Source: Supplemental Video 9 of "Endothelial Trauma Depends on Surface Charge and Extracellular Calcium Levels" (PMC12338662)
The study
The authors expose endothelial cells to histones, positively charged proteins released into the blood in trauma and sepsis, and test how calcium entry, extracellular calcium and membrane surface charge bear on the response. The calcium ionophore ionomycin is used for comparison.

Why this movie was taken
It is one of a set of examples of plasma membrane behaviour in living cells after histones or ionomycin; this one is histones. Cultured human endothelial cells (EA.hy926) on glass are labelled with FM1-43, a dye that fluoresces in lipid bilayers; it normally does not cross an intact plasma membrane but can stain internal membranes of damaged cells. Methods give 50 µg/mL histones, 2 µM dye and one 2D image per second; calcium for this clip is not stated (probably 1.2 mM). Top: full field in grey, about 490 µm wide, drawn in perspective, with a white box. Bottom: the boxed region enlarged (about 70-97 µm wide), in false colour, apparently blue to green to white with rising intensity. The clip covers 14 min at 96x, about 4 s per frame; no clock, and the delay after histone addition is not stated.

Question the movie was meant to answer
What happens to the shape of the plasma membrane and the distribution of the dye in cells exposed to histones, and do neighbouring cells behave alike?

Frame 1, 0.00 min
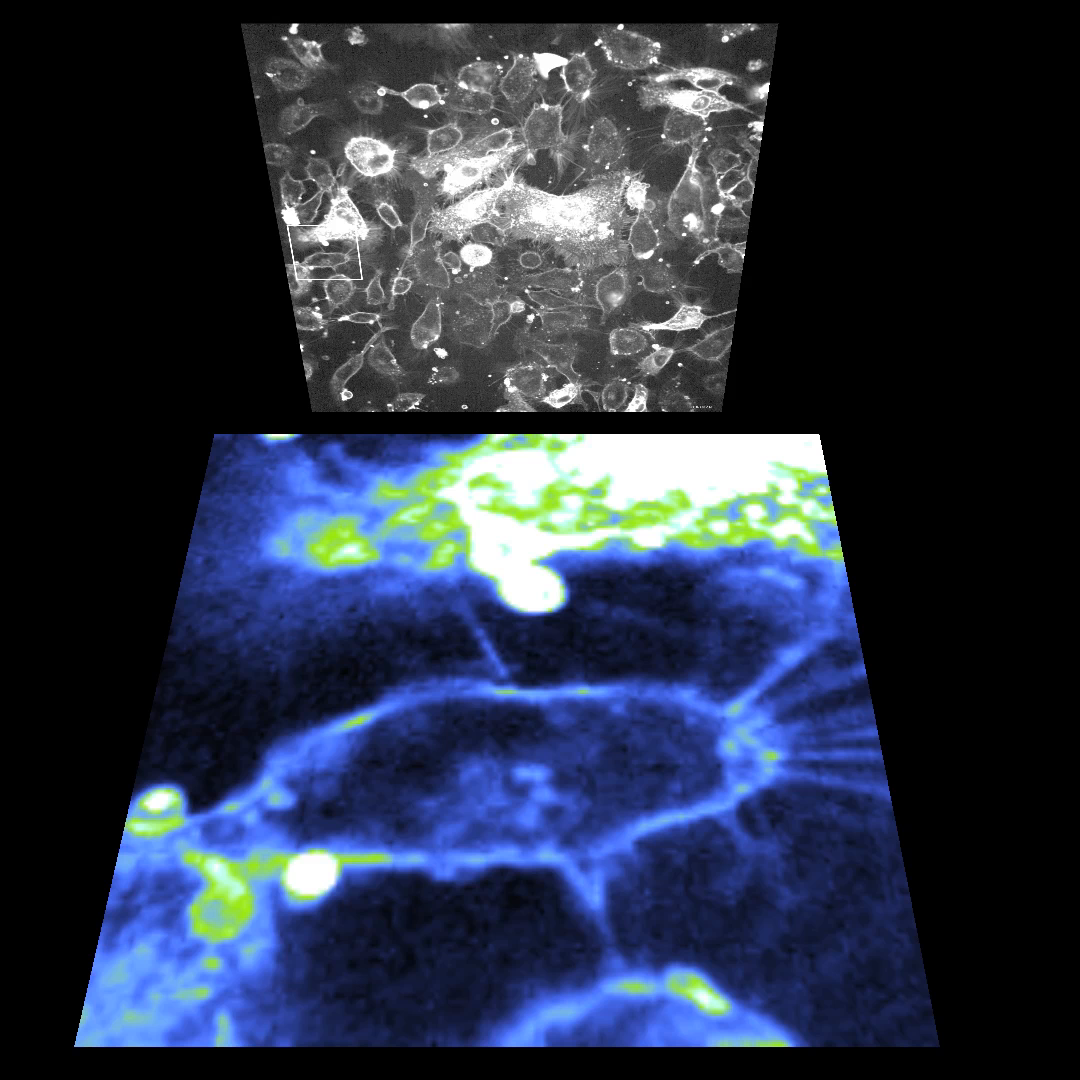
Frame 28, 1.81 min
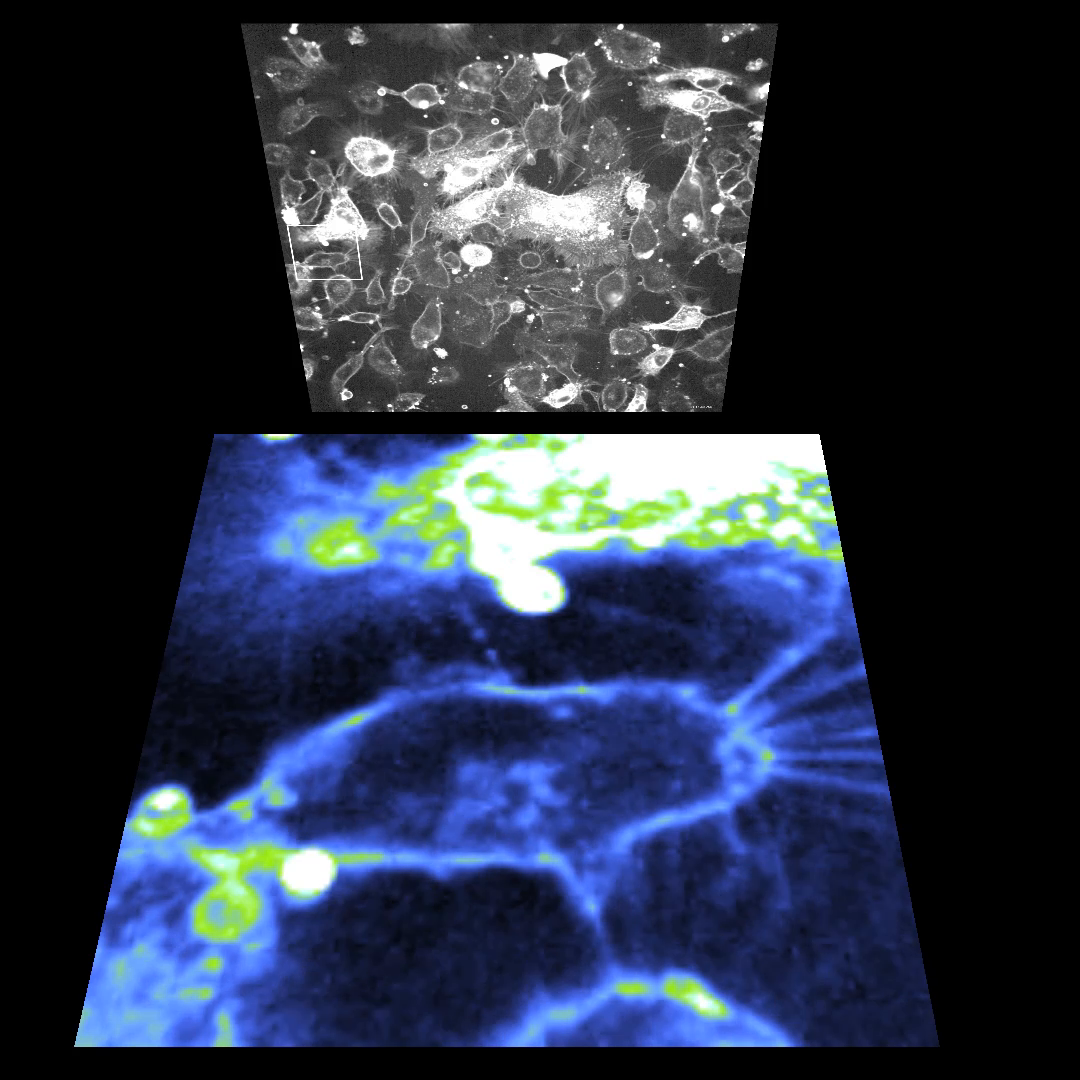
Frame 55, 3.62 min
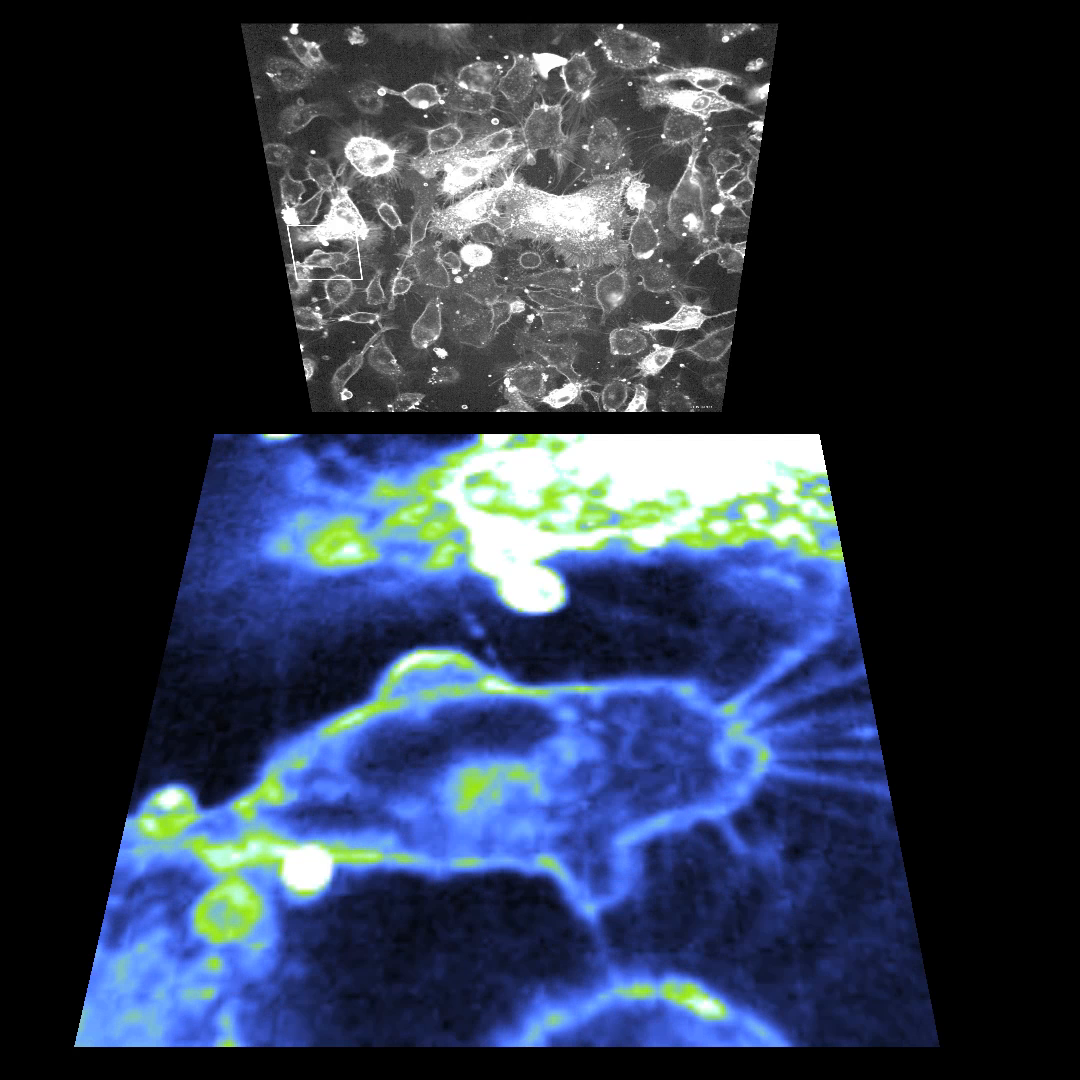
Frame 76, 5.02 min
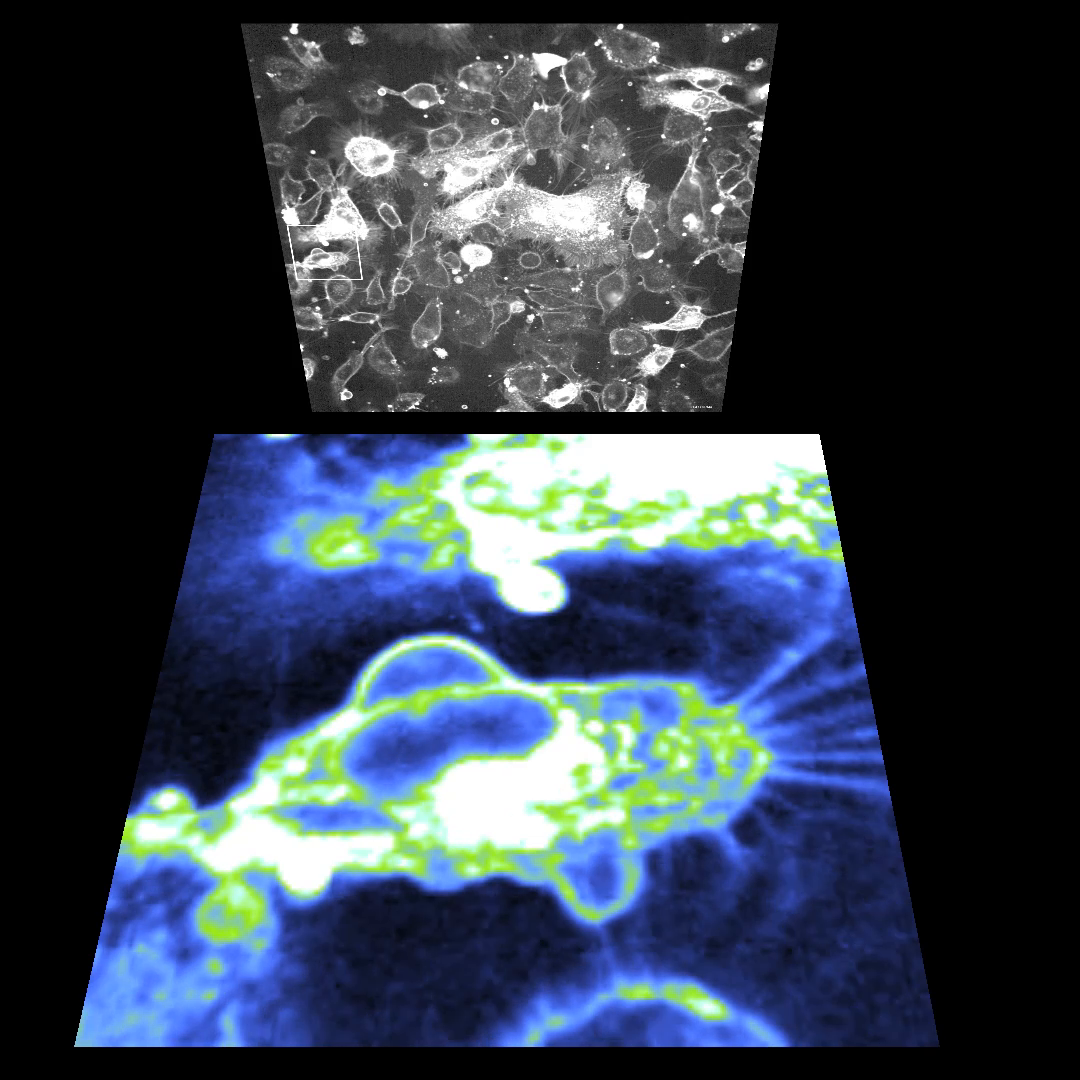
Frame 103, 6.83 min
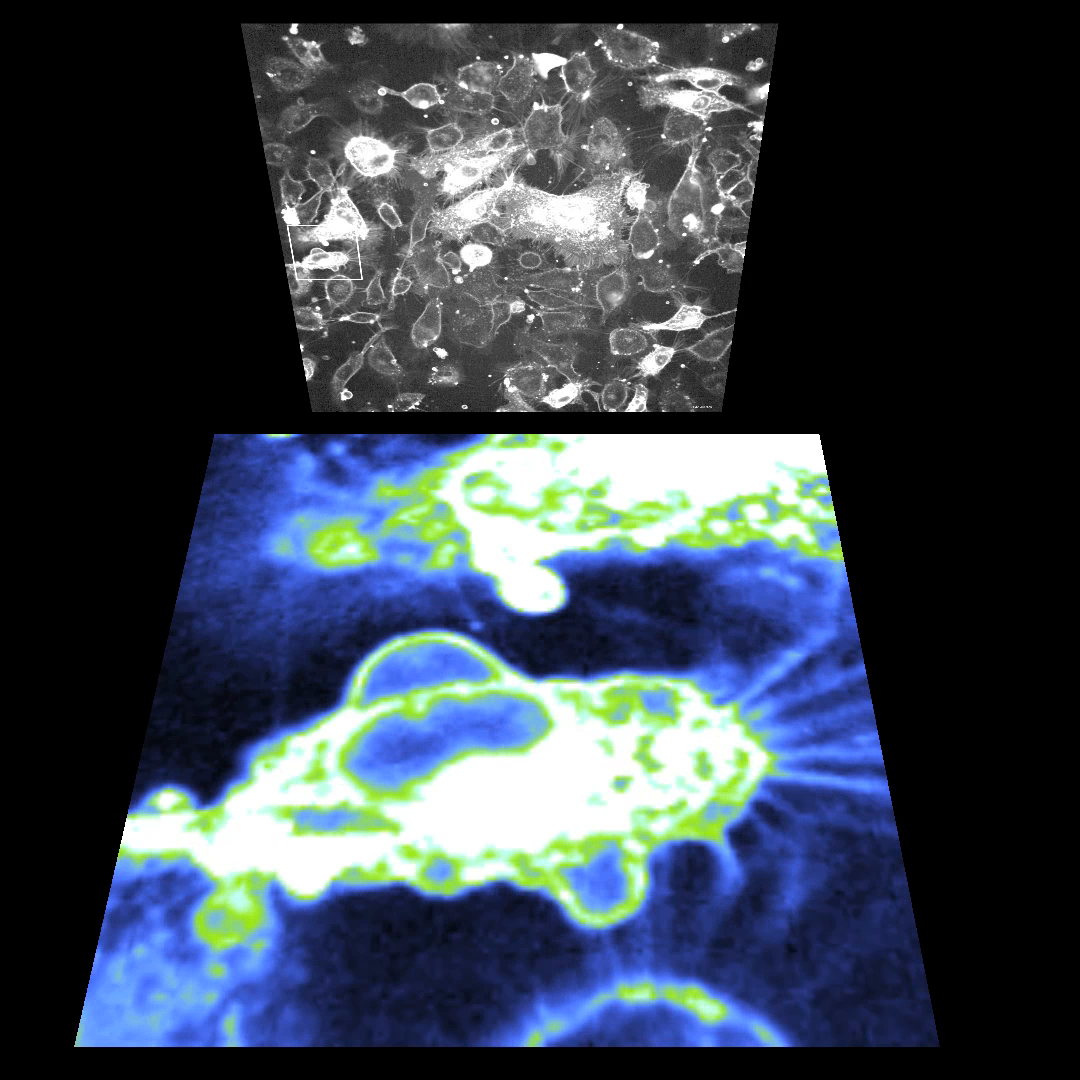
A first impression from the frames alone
The first bleb is foretold by a fold and a beading process more than two minutes earlier. Seen: the thin process turns from a near-continuous line into dots by 1-2 min. A faint fold lifts off the outline beside its base from about 0.5 min and strengthens, and the bleb later inflates at that fold, before which interior staining is unchanged. Known: membrane tubes can pearl when tension, curvature or their actin support changes. Inference: a local cortical or membrane defect exists before general permeability, so mechanical failure may come first and leak second. If this is general, membrane shape could predict which cell fails and where.

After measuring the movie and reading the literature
A small fold marks the later bleb site
In one histone-treated endothelial cell, a small fold of surface membrane grew for over two minutes where the first bubble later swelled, but the bubble did not clearly rise before dye began to enter, and beaded threads also occurred around a cell that never filled with dye.

The decisive tests could not be run: there is no actin or calcium channel, and the wide field is too coarse to compare every bleb with matched edge sites. What follows is one cell.

The observation holds. A thin arc of membrane lifts from the upper flank beside a process base. Signal there climbs from 107 to 176 over frames 1-40 while the adjacent flank does not change. The process goes from nearly continuous to fragmented (variation 0.13 to 0.44); three right-pole fibres do not. The first bleb swells at the fold. A few edge positions elsewhere also brightened (+20 to +54 on the upper edge, more in an unreliable lower scan), so edge brightening alone is not specific.

'Mechanical failure first, leak second' is not shown. The fold brightens at frame 42 and holds a bright spot by 44; the rim moves from about 44; interior staining passes 5 SD at 44-45 and reaches the far flank by 59. One interior patch already creeps up between frames 37 and 42, so dye may start slightly before the bleb. A duplicated frame 43 limits the timing. Only the fold is clearly earlier, and FM1-43 could miss a small calcium leak; the paper reports calcium surges at 2-5 minutes, well before dye.

The second large bleb also fills a faint web at a process base, but after dye entry, and that process hardly beads. Thus 2 of 2 large blebs lie at process bases, yet a third region with fibres, the right pole, made none.

Among five other movies, one (Vid 11) has a faint edge at the later bleb site at about frames 15-25, before dye at 28-31, in a field that was brightening generally. In the ionomycin movie dye precedes the bleb. In Vid 8, an earlier recording of this field, a rounded cell's fibres bead and it blebs without filling; it stays dark through Vid 9 (94.6-97.6) while the target goes from 101 to 241. Beading is therefore not a sufficient sign of leak. The target's upper process also looked faint or interrupted at times in Vid 8, and the neighbour above was injured first.

The paper reports hot spots, ruffling and end-stage blebs, and Figure 4 shows this cell's end points, not the sequence. Shape-predicted bleb sites are known in Dictyostelium. What remains is a real local precursor in one cell, most simply a ruffle-like edge that became the bleb site. Cause and generality are untested.

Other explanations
(1) Ordinary ruffle in a coincidental place: the paper describes histone ruffling at edges near adjacent cells. One site cannot exclude it; about 0.2.
(2) Mechanical failure first, leak second: 0 of 2 large blebs clearly expand before dye. Only the fold is early. Calcium is unmeasured here, and the paper reports calcium surges at 2-5 min, well before dye; FM1-43 may miss small leaks. About 0.12.
(3) Focus or height change during retraction brings another edge into the plane: not global, since the neighbouring flank is unchanged, but possible locally; about 0.08.
(4) Beading as a specific precursor: disfavoured. In Vid 8 one rounded cell's retraction fibres bead and it forms small blebs without filling; its interior is 91.8 at the end of Vid 8 and 94.6-97.6 through Vid 9, while the target goes from 101 to 241.

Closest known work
Nearest opened: PMC5532237 (by passages): in Dictyostelium, cell outline geometry predicts bleb sites, concave regions preferred because tension detaches membrane from cortex. Same: shape before the bleb predicts where. Differs: migrating amoebae without injury. Left as new: a single example of a fold at a process base preceding an injury bleb.
PMC12338662 (source, opened by passages): hot spots, ruffles, blebs; no precursor at the bleb site found.
PMC9592583 (opened by passages): toxin MbxA, rapid Sytox entry with blebbing in human cells. Same: permeabilisation and blebbing close in time. Differs: no bleb-site precursor in the passages read.
Abstracts only: PMC7018976 (beaded nanotubes from membrane heterogeneity and tension, model); PMC9950420 (local swelling of retraction fibres, tension); PMC5709380 (bleb initiation and weakened cortex); PMC4111512 (title: cytoskeletal collapse and late blebbing).

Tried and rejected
The first crop of the target's history, and the first 'rounded cell' reading of 104-144, were at wrong places in the rectified field; redone in a check. The lower-edge scan is unreliable where tracking jumps onto the process; its positive values are reported but not used in support. The Vid 11 outside box lay beyond the bleb and only followed background (81 to 97 against 84 to 97 early on), so only the kymograph was used there. Backtracking all blebs in the wide field was not possible (about 1-2 pixels per structure). The burned-in clock was unreadable, so the gap between Vids 8 and 9 is unknown; correlation at the join is 0.89 against 0.998 for adjacent frames, so a gap or a changed display is likely.

